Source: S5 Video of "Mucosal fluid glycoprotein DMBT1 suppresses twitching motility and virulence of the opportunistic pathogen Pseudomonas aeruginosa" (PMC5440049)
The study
The authors ask how human tear fluid protects the cornea against the bacterium P. aeruginosa, looking at twitching (surface movement powered by type IV pili) and at DMBT1, a large glycoprotein found in tears and saliva and known as an agglutinin of many bacteria.

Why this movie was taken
To look at the bacteria themselves in the presence of DMBT1. Wild-type strain PAO1 was kept with DMBT1 purified from human saliva (100 ng/µl) at 37°C for 4 h, then filmed; a companion movie (S4 Video) shows PAO1 in PBS without DMBT1. Single panel, greyscale, no fluorescent marker described; the imaging mode for this movie is not stated. 40× lens, frames taken with no delay. The caption calls it a 10 s movie at 10 frames per second; the file has 51 frames, so the exact frame interval is unsure. No scale bar or clock is printed.

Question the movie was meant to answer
In DMBT1, how are the bacteria distributed (singly or in groups), and do they move, and how?

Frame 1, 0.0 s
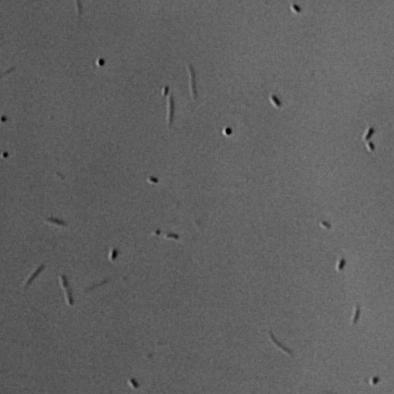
Pseudomonas aeruginosa PAO1 is a rod-shaped bacterium with two motors: a single polar flagellum that drives swimming through liquid, and type IV pili that extend, grip a surface and retract, dragging the cell along in slow twitching. DMBT1, the large salivary and tear glycoprotein added here, is known to bind many bacteria and can crosslink them into clumps. After 4 h with it, the film asks whether these cells have aggregated and whether they still move.

At this moment the population is mostly dispersed: about two dozen cells lie singly, with no large aggregate in view. The few close pairs, such as two rods meeting at an angle, could be daughters still joined after division, cells held together by DMBT1, or chance neighbours. Compact, high-contrast rods are probably slow or attached cells, and the round profiles are probably rods seen end-on, perhaps tethered by one pole. Several longer, fainter, sometimes curved profiles are probably cells swimming during the exposure, smeared along their paths, although elongated cells or end-to-end chains are possible. If they are swimmers, the flagella still work in DMBT1. One frame cannot prove movement, and twitching, at typically under a micrometre per second, would be hard to see in such a short film.

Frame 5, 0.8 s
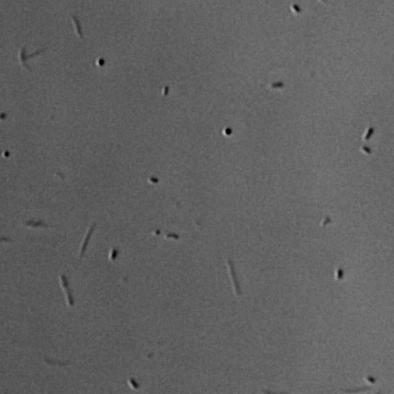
Flagellar swimming is clearly active after 4 h in DMBT1. One long faint profile advances almost straight across the centre in steady steps, covering many cell lengths in 0.8 s, and another follows a curved path past a stationary rod. Twitching is far too slow for this, and drift would carry the neighbours along, yet many compact rods stay put. A wavy-edged cell seems to go one way and then back, as expected if its polar flagellar motor reversed.

Other cells turn without travelling far. A faint rod keeps changing orientation almost in place, probably turned by its flagellum while loosely attached, although tumbling is possible. In the angled pair, one rod swings and a gap opens while its partner stays fixed, which weakens the case for a rigid join.

One correction: the long, notched profile that never moves is not a swimmer, but probably a dividing cell or two cells end to end. No clumps have formed.

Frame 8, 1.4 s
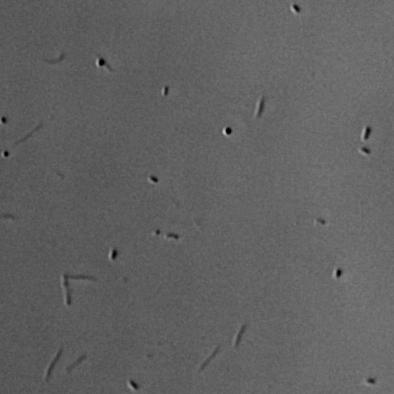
Free swimmers are now meeting other cells in DMBT1 and not being caught, which is the most direct evidence so far against strong cell-to-cell stickiness. One swimmer runs down alongside the notched, probably dividing cell and continues well beyond it; a second arrives from its far side, crosses its upper pole and emerges opposite. Either might have passed at a slightly different depth, so true contact is not proven. The notched cell then pivots slightly, so it is not rigidly fixed as I implied earlier; a nudge or the swimmers' flow could have turned it.

A slower cell turns from lying crosswise to nearly upright, then moves off, probably as its flagellar thrust carries it away from the surface. Another now overlaps a round, stationary cell, and whether it stays will separate capture from a crossing. The loosely held rod keeps rotating in place, and most compact cells remain put.

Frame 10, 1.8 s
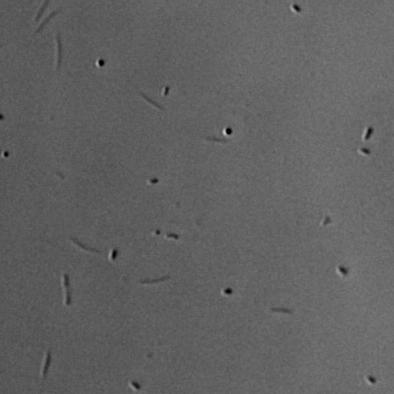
The open question about capture is settled: the swimmer that overlapped the round, stationary cell was only crossing it and continues in nearly its original direction while the round cell stays put. The swimmer at the notched cell also leaves, another curves close past a second round cell, and two that overlap near the upper left are apart again 0.2 s later. Repeated separation is evidence against strong cell-to-cell adhesion at this DMBT1 concentration, although passing at different depths remains possible.

Swimmers can also stop. Of two running together in the lower half, one veers away, while the other is probably the compact, nearly end-on cell now sitting in previously empty space. It may have landed by one pole, or simply be pointing along the viewing axis. A compact cell to its right turns through a large angle with little displacement, which suggests a loose, one-ended hold on the surface.

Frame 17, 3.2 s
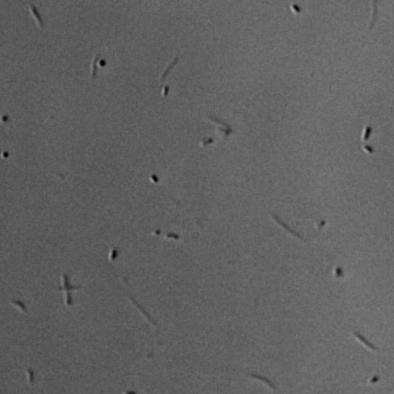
One swimmer has switched to surface holding without joining another cell. The bacterium curving past the round cell near the centre at 1.8 s probably became the compact rod just below it at 2.0 s, which then turns through successive angles with little net travel. It stops short of the round cell, so a loose hold on the surface seems likelier than DMBT1 bridging the two cells.

Stopping is not always lasting: the compact cell I thought had landed in the lower half leaves within 0.2 s, so it was probably pointing briefly along the viewing axis or only pausing.

Another swimmer probably reverses its flagellar motor. It runs across the newly stopped rod and on toward the lower right, shortens to a compact profile at 2.8 s, as expected if it nearly stopped, and by 3.0 s lies back along the same line. By 3.2 s it probably overlaps the round central cell, whose outline looks tilted; whether it was nudged is unclear.

Adhesion between cells still looks weak. Another swimmer passes a stationary cell at lower left, and one now crosses the notched cell. Several stationary rods swivel in place, including the loosely held one, probably on one-ended attachments. No clumps have formed.

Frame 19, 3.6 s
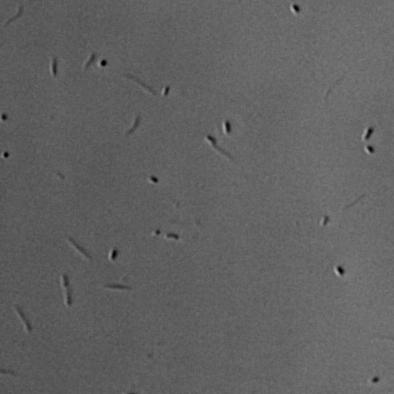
Swimmers keep leaving the cells they meet, so adhesion between cells still looks weak. The bacterium overlapping the round central cell at 3.2 s probably swam on past a second stationary rod farther toward the upper left, held by neither. The cell crossing the notched one also comes out the other side, and two more swimmers run close past compact rods without stopping.

The central cell that looked round now shows its length, first oblique and then nearly upright, while its position hardly changes. This supports reading at least this round profile as a rod seen end-on, probably held by one pole. Its tilt came with the swimmer's passage, so a nudge or flow may have tipped it, but its own flagellum could also have done so. Its neighbour below keeps swivelling and now overlaps another swimmer.

The best candidate for a lasting contact is the rod turning beside the round cell at upper left: it lingers for 0.4 s, but its shifting angle and the visible gap argue against a rigid bond.

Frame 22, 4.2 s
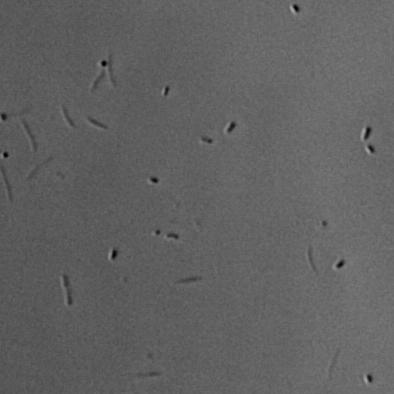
The best candidate for a DMBT1-held contact has failed: the rod lingering beside the round cell at upper left moves clear by 3.8 s. A sterner test follows when several swimmers converge there into a branched figure at 4.0 s. By 4.2 s they are separate again, though crowding prevents me from matching each cell across the encounter. Two rods now lie close to the same round cell, one apparently touching it, so that contact remains open. The swimmer overlapping the lower central rod at 3.6 s also runs on toward the upper left.

Attached cells keep swivelling independently. At right, one rod shortens to a round profile and reappears tilted the opposite way, with little displacement, as expected for a cell pivoting on one pole. Another, farther up, becomes nearly round after a swimmer passes; flow, contact or its own flagellum could have tipped it. The bacteria thus remain mostly single, with active swimming and no lasting clump; twitching cannot be judged at this speed.

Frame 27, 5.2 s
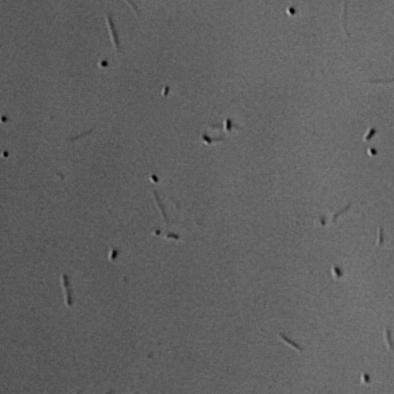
Surface-held and free-swimming bacteria are still two separate populations, and DMBT1 again fails to hold them together. The contact left open at 4.2 s breaks up: after another swimmer-like profile briefly abuts it at 4.4 s, the round upper-left cell is alone by 4.6 s.

The lower rod of the central pair turns steadily through roughly 70° every 0.2 s, about one apparent turn per second, while its centre traces a tiny loop. It is probably tethered near one pole and driven round by its flagellum. Sampling this coarse could hide a different speed or direction.

In the lower half, one swimmer advances about one profile length per 0.2 s along an arc, then bends back, so propulsion remains strong. Another passes the rod below the central pair and continues; that rod steepens, perhaps nudged or moved by flow. Two swimmers travelling side by side without merging now overlap the central pair; whether they separate remains open.

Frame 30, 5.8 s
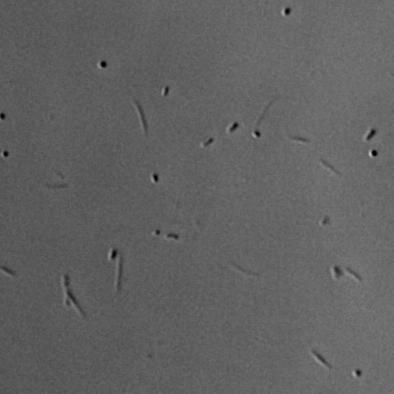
One of the two swimmers that overlapped the central pair has probably stopped, while the other keeps going. By 5.4 s a compact cell sits just beyond the pair and holds its place. The likely companion passes it and runs on to the right, so they have separated. The newcomer is probably held by one pole, though a pause or end-on view is possible. By 5.8 s another swimmer, curving in from the right edge, abuts it.

A held cell has lost its place. The compact cell near the lower right, still until about 5.0 s, creeps up and left and is about one and a half cell lengths away by 5.8 s, with no swimmer touching it.

Meetings with held cells again fail to capture swimmers. One probably crosses the loosely held swiveling rod at right, then passes the compact rod below it, and another runs across the two small fixed cells beneath the centre and emerges beyond them. Two more, arriving from below, now overlap the notched cell and lie alongside a compact rod, so those contacts remain open.

The lower central rod no longer turns evenly: its angle barely changes until 5.6 s, then swings by 5.8 s. The steady turning was therefore interrupted, perhaps because its flagellar motor paused or reversed, or because the sampling is coarse.

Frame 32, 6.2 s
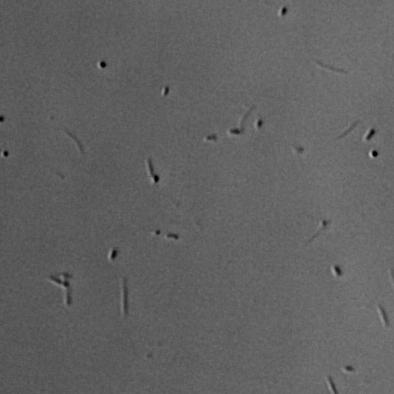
Flagellar reversal gives at least one cell a way out of a contact. The swimmer lying alongside the compact rod at lower left edges up beside it by 6.0 s, then runs back down and clear by 6.2 s, probably because its motor switched direction. The cell abutting the compact rod at right also leaves, so two more contacts fail to last.

Two contacts remain open. One swimmer heads straight down onto the central cell, slows sharply by 6.2 s and still abuts it; it could be sticking, pausing or reversing. At the notched cell, a second swimmer from the left edge joins before the first has clearly left, making a branched figure too crowded to resolve. Another curves up to the loosely held rod at right.

The newcomer beside the central pair swings nearly upright and shifts by almost a cell length between 6.0 and 6.2 s, so its hold is probably slipping. Both cells of that pair turn separately, so no rigid bond joins them.

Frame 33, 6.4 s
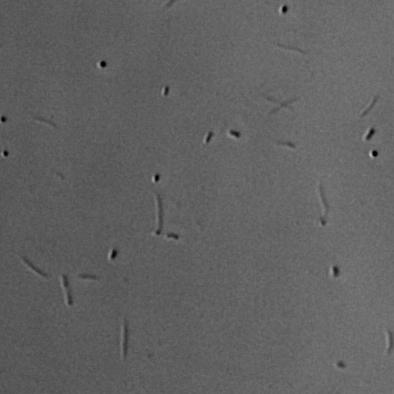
The two contacts left open at 6.2 s both break, so DMBT1 is still not holding meeting cells together. The branched figure at the notched cell resolves into three separate bacteria within 0.2 s: the notched cell stays put, tilted slightly, with one swimmer clear on each side. Whether they crossed or reversed out cannot be told. The central cell is alone again too. The swimmer slowed against it has probably resumed its downward run, since a similar profile now reaches the small fixed cell below; that would make the slowing a pause, not capture.

At the loosely held rod on the right, the swimmer that was below now appears above, still touching it, as if passing across.

The newcomer beside the central pair, already shifting at 6.2 s, is gone from its place, so its hold lasted only about a second. It is probably one of two swimmers now crossing nearby. In the pair, the left rod swings nearly upright while its partner turns less, consistent with separate pivots.

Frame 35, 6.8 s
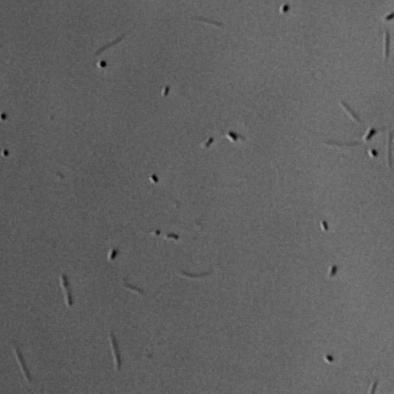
The contacts open at 6.4 s again fail to last, so meeting in DMBT1 still does not bind these cells. The swimmer touching the loosely held rod at right is gone by 6.6 s. At the central cells, the swimmer that had slowed clears the lower rod and runs on along an arc toward the right, which supports a pause rather than capture. The two bacteria from the notched cell head off in opposite directions, and the two crossing at upper right have also separated.

Another swimmer near the bottom probably reverses its flagellar motor: it runs down, shows a short, sharp profile at 6.6 s, as expected if it was nearly stopped, then is farther up by 6.8 s, although a swap of cells is possible.

Two new contacts are open. A slower cell approaches the right rod of the central pair and now abuts it, and a swimmer reaches the compact rod at right. The pair's left rod keeps turning almost in place, still independent of its partner.

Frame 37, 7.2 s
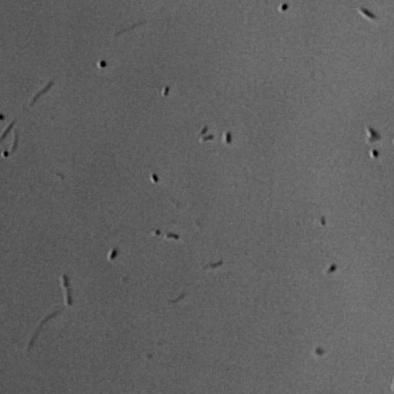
A bacterium that left its hold is now clearly travelling. The compact cell near the lower right, on the move since about 5.0 s, has gone roughly six cell lengths up and left, at about three cell lengths per second over the last second. That pace is far below a free swimmer's here, but so steadily directed that random jostling cannot explain it. The loosely held rod at right, by contrast, fades to a smudge at 7.0 s and reappears faint almost in place, so it is probably tilting out of focus as it turns.

DMBT1 still fails to hold contacts. The slower cell leaves the right rod of the central pair and probably reaches the left one, forming a V that remains open. The swimmer at the compact rod at right appears to run on beyond it, but another arrives, slows and now overlaps that rod. Elsewhere, a swimmer probably arcs around the lower pole of the notched cell and continues, as steady flagellar propulsion would allow.

One swimmer below the central cells shortens and barely advances by 7.2 s, probably pausing or starting to reverse. Two others reach a compact cell at the left edge, leaving that encounter open too.

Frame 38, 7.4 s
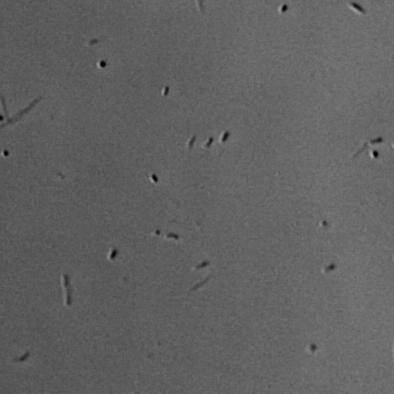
Three more contacts come apart, so DMBT1 still leaves these cells free to separate. The V beside the central pair opens as its slower visitor moves off, leaving three separate rods; the pair's own rods tilt without joining. The overlap at right resolves into a compact rod, now lying nearly crosswise, and a fainter swimmer pointing away, its inner end still almost touching. Both swimmers at the left-edge cell have gone, but two elongated profiles now meet at the next cell up that edge, leaving a new contact open.

Swimming speed is uneven. Of two cells below the centre, one probably resumes running with a longer smear while the other creeps along, though they could have swapped. The arcing swimmer from the notched cell is probably the short profile at lower left, pausing or reversing. Another, running leftward along the top, also shortens abruptly near the upper-left round cell.

The loosely held rod at right turns nearly end-on close to its place, favouring pivoting over detachment. The lower-right cell keeps travelling up and left at the same slow pace.

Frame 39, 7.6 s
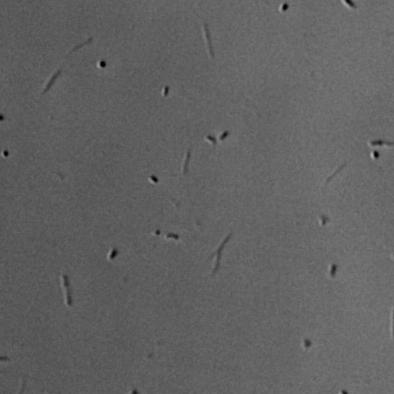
DMBT1 still does not hold meeting cells. The two profiles meeting at the left edge are gone from the edge cell, which stays put. One of them probably runs on up and inward past the upper-left round cell's left side. The other fast profile nearby is probably the swimmer that had shortened at the top, now heading down and left, so the two are approaching each other. At right, the swimmer whose end almost touched the crosswise rod is clear by several cell lengths on its earlier heading. That rod now looks longer, probably because another swimmer from the right edge overlaps it end to end, so this contact is open.

The slow visitor speeds away from the central pair with a longer smear. The pair's left rod swings to the opposite tilt while its partner turns less, as expected for separate pivots.

Below the centre, the two uneven swimmers have probably both moved up and now cross in a branched figure, leaving another contact open.

At right, a held rod swings nearly upright in place. The lower-right cell continues its slow run up and left, and the rod near the upper-right corner also slips along its length, probably swimming slowly.

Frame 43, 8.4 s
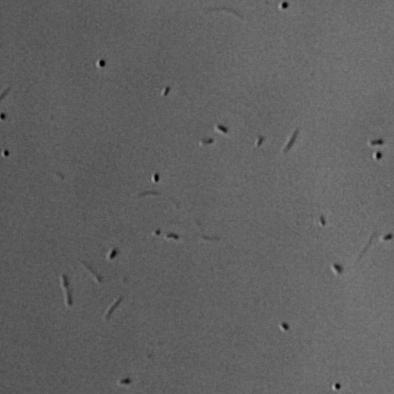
The contacts left open at 7.6 s come apart within 0.2 s, so brief meetings in DMBT1 still do not become clumps. The branched figure below the centre splits into two swimmers, one running toward the upper right, the other arcing left. The overlapped rod at right is compact again. The two upper-left swimmers pass each other at 7.8 s and leave in opposite directions.

Swimmers steer past held cells along tight curves. One rounds the upper pole of the notched cell. Another arcs past the loosely held rod, meets the compact rod below it at 8.2 s and leaves by 8.4 s; that rod tilts, perhaps nudged. The swimmer passing the central pair shortens to a compact rod by 8.4 s, so it has paused, landed or begun to reverse; the pair's rods pivot separately.

The lower-right cell covers nearly three more cell lengths and is now about ten from where it was held. Two slow cells at the bottom edge shift up and left too, by about one cell length, so weak local flow remains possible; the cells held elsewhere do not follow.

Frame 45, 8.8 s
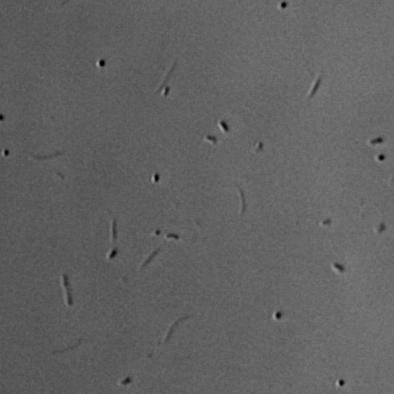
A swimmer has settled beside the central pair without joining it. The cell that shortened to the pair's right at 8.4 s keeps its place through 8.8 s, changing angle each 0.2 s while its centre moves only a fraction of its length, as expected for a bacterium held by one pole and turned by its flagellum.

Others swim steadily: one runs almost straight toward the upper right, advancing about one profile length every 0.2 s, while another leaves the notched cell's neighbourhood along a tight clockwise arc, turning from downward to nearly leftward. A third, from the left edge, probably passes just beneath a round cell and carries on inward.

Two encounters are open. One swimmer bends down from the top onto a compact rod, and another curves down until its end almost touches the lower-left compact rod. Cells remain single, with no clump.

The left rod of the central pair swings upright, then tilts, with little travel. At the right edge, the round cell has crept slowly away from its rod-shaped neighbour, so no bond fixes them together. Shared flow now looks unlikely, because the lower-right cell keeps moving up and left while the two bottom-edge cells have stopped; slow swimming along the surface fits better.

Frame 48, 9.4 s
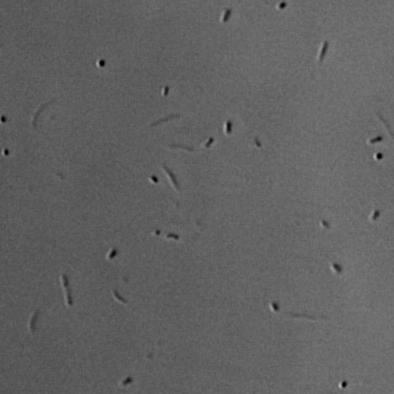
Both encounters left open at 8.8 s end in passage, so DMBT1 still does not capture swimmers. One continues past the upper compact rod and arcs toward the left edge; the other crosses the lower-left rod and emerges below it. A third crosses one of the two cells beneath the centre and runs on past the round central cell, which tilts as it goes by, perhaps tipped by flow or contact.

Flagellar propulsion is not always steady. Near the upper right, the straight swimmer shortens at 9.2 s, then lies slightly back along its path at 9.4 s, probably a motor reversal. Another slows beside the central pair's left rod before running on leftward, while a newcomer from the top edge has become compact and barely moves, so it has stopped or paused.

The cell that settled to the right of the central pair keeps its hold: its centre traces a small loop about every 0.8 s, as a rod circling on one attached end would. The slow traveller from the lower right, now below and right of centre, nearly halts by 9.4 s; it was under way long before a swimmer passed it, so contact cannot explain its journey. The pair's rods still turn separately, and no clumps have formed.

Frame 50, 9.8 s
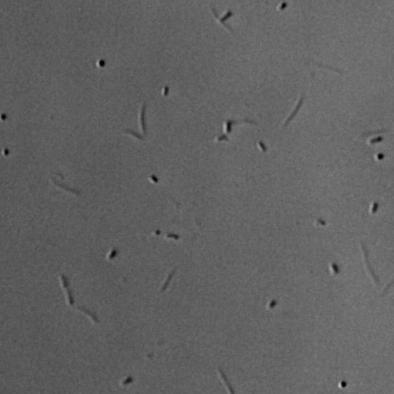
The straight swimmer near the upper right did reverse its flagellar motor: it runs back down and left past the place where it had shortened, its smear lengthening as it regains speed.

DMBT1 still does not trap swimmers. One crosses the upper end of the central pair's right rod at undiminished pace, and another probably passes the notched cell's lower pole. To the left of the pair, two swimmers meet in a V, but their touching ends exchange between 9.6 and 9.8 s, as expected for crossing paths, not a bond. A swimmer overlapping the upper compact rod, now more tilted, leaves that contact open.

The pair itself has changed. Its left rod swings over, shifts about one cell length and now abuts its partner, so its surface hold has probably slipped; whether the two stick is unknown. As the film nears its end, the bacteria remain mostly single and vigorously motile, although judging DMBT1's effect needs the PBS movie.

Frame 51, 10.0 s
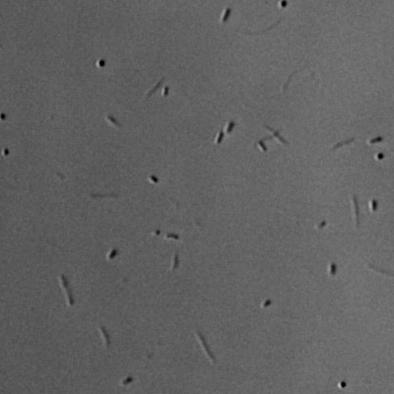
The last contacts mostly come apart, so the film ends with DMBT1 still not gathering these cells into clumps. The upper compact rod is alone again, the swimmer at the notched cell's lower pole has run on downward, and the V beside the central pair has split, one cell passing another compact rod.

The pair's left rod swings from nearly crosswise to steep while its partner tilts less. They lie close but turn separately, which argues against a rigid bond, though not against a loose one. One encounter stays unresolved: the reversing swimmer probably now crosses another beside the compact rod to the pair's right.

Over the whole film, PAO1 remains mostly single, with swimmers running, curving and probably reversing, and other cells pivoting on weak holds. Flagella and adhesion therefore work without visible aggregation. Pili were not tested: DMBT1 could still impair twitching without clumping cells, but showing that needs a slower assay and the PBS comparison.

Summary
PAO1 cells kept 4 h in DMBT1 remain mostly single and divide between two states. Swimmers, probably driven by their polar flagellum, run straight or curve from 0.8 s to the end at roughly 11–23 cell lengths per second if frames are 0.2 s apart. Compact cells keep their places, many pivoting as if held by one pole; the round central cell shows its length by 3.6 s. Cells pass between states. A swimmer stops below the central cell at 2.0 s and stays, turning, to the end. A newcomer beside that pair holds from 5.4 s and leaves by 6.4 s; another stops there at 8.4 s and remains. In the other direction, a lower-right cell, still until about 5.0 s, leaves and travels about twelve cell lengths by 10.0 s. Meetings usually end within 0.2–0.4 s by crossing. Some swimmers probably reverse their motors (3.0, 6.2, 6.8, 9.4 s). The tangles at 4.0, 6.2 and 7.6 s all come apart. At 10.0 s the central pair lies close but has turned separately, and one crossing is unresolved.

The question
In DMBT1 the bacteria are mostly single and many swim. The frames at 0.0, 3.6 and 10.0 s show similar dispersal and no clump, and separations at 4.2, 6.4 and 8.4 s argue against strong cell-to-cell adhesion. The PBS movie shows the same mixture of swimmers and held cells; its field is more crowded and has more close neighbours, so nothing suggests that DMBT1 gathers cells, though one field each, at different density and focus, cannot measure a small effect. Other work agrees: purified salivary DMBT1 clumped Streptococcus but not P. aeruginosa, although it bound pili and inhibited twitching [PMC6739395]. This movie answers distribution and swimming. It does not tell how cells are held, since pili, flagella or DMBT1 on the surface could anchor them. It cannot judge twitching, which is too slow for 10 s. Speeds are approximate because the frame interval is uncertain.

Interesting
1. Held rods spin. The lower central rod turns about 65° per 0.2 s, near one turn per second, until about 9.6 s, with stalls near 5.4 and 7.0 s. The loosely held rod at right turns at a similar apparent rate in the opposite sense, and the cell that stopped at 8.4 s circles about every 0.8 s. Their centres trace small loops, as rods turning on one end would. Flagellar rotation of a tethered cell is likely (moderately sure; coarse sampling could hide the true rate or sense). In one earlier assay most antibody-tethered P. aeruginosa had stopped rotating within minutes [PMC6855561]; these spinners may be recent arrivals, as two clearly are, or DMBT1 may delay stopping. Test with faster, longer filming and flagellar-motor and pilus mutants, with and without DMBT1.

2. Held cells sometimes tilt as swimmers pass (3.6, 4.2, 9.4 s). Flow or contact could shake weak holds loose, but coincidence is possible (low confidence). Test by comparing tilts during passes and at matched random times.

3. The lower-right cell moves steadily up and left from about 5.0 s, at about three cell lengths per second between 6.2 and 8.6 s, then slows. This is too directed for Brownian motion and probably too fast for ordinary twitching, yet several times slower than the swimmers; other slow cells move at different times and in other directions, so shared flow is unlikely. Slow swimming along the surface fits best (sure of movement, unsure of cause). Test with tracer beads, flagellar labelling and a pilus mutant.

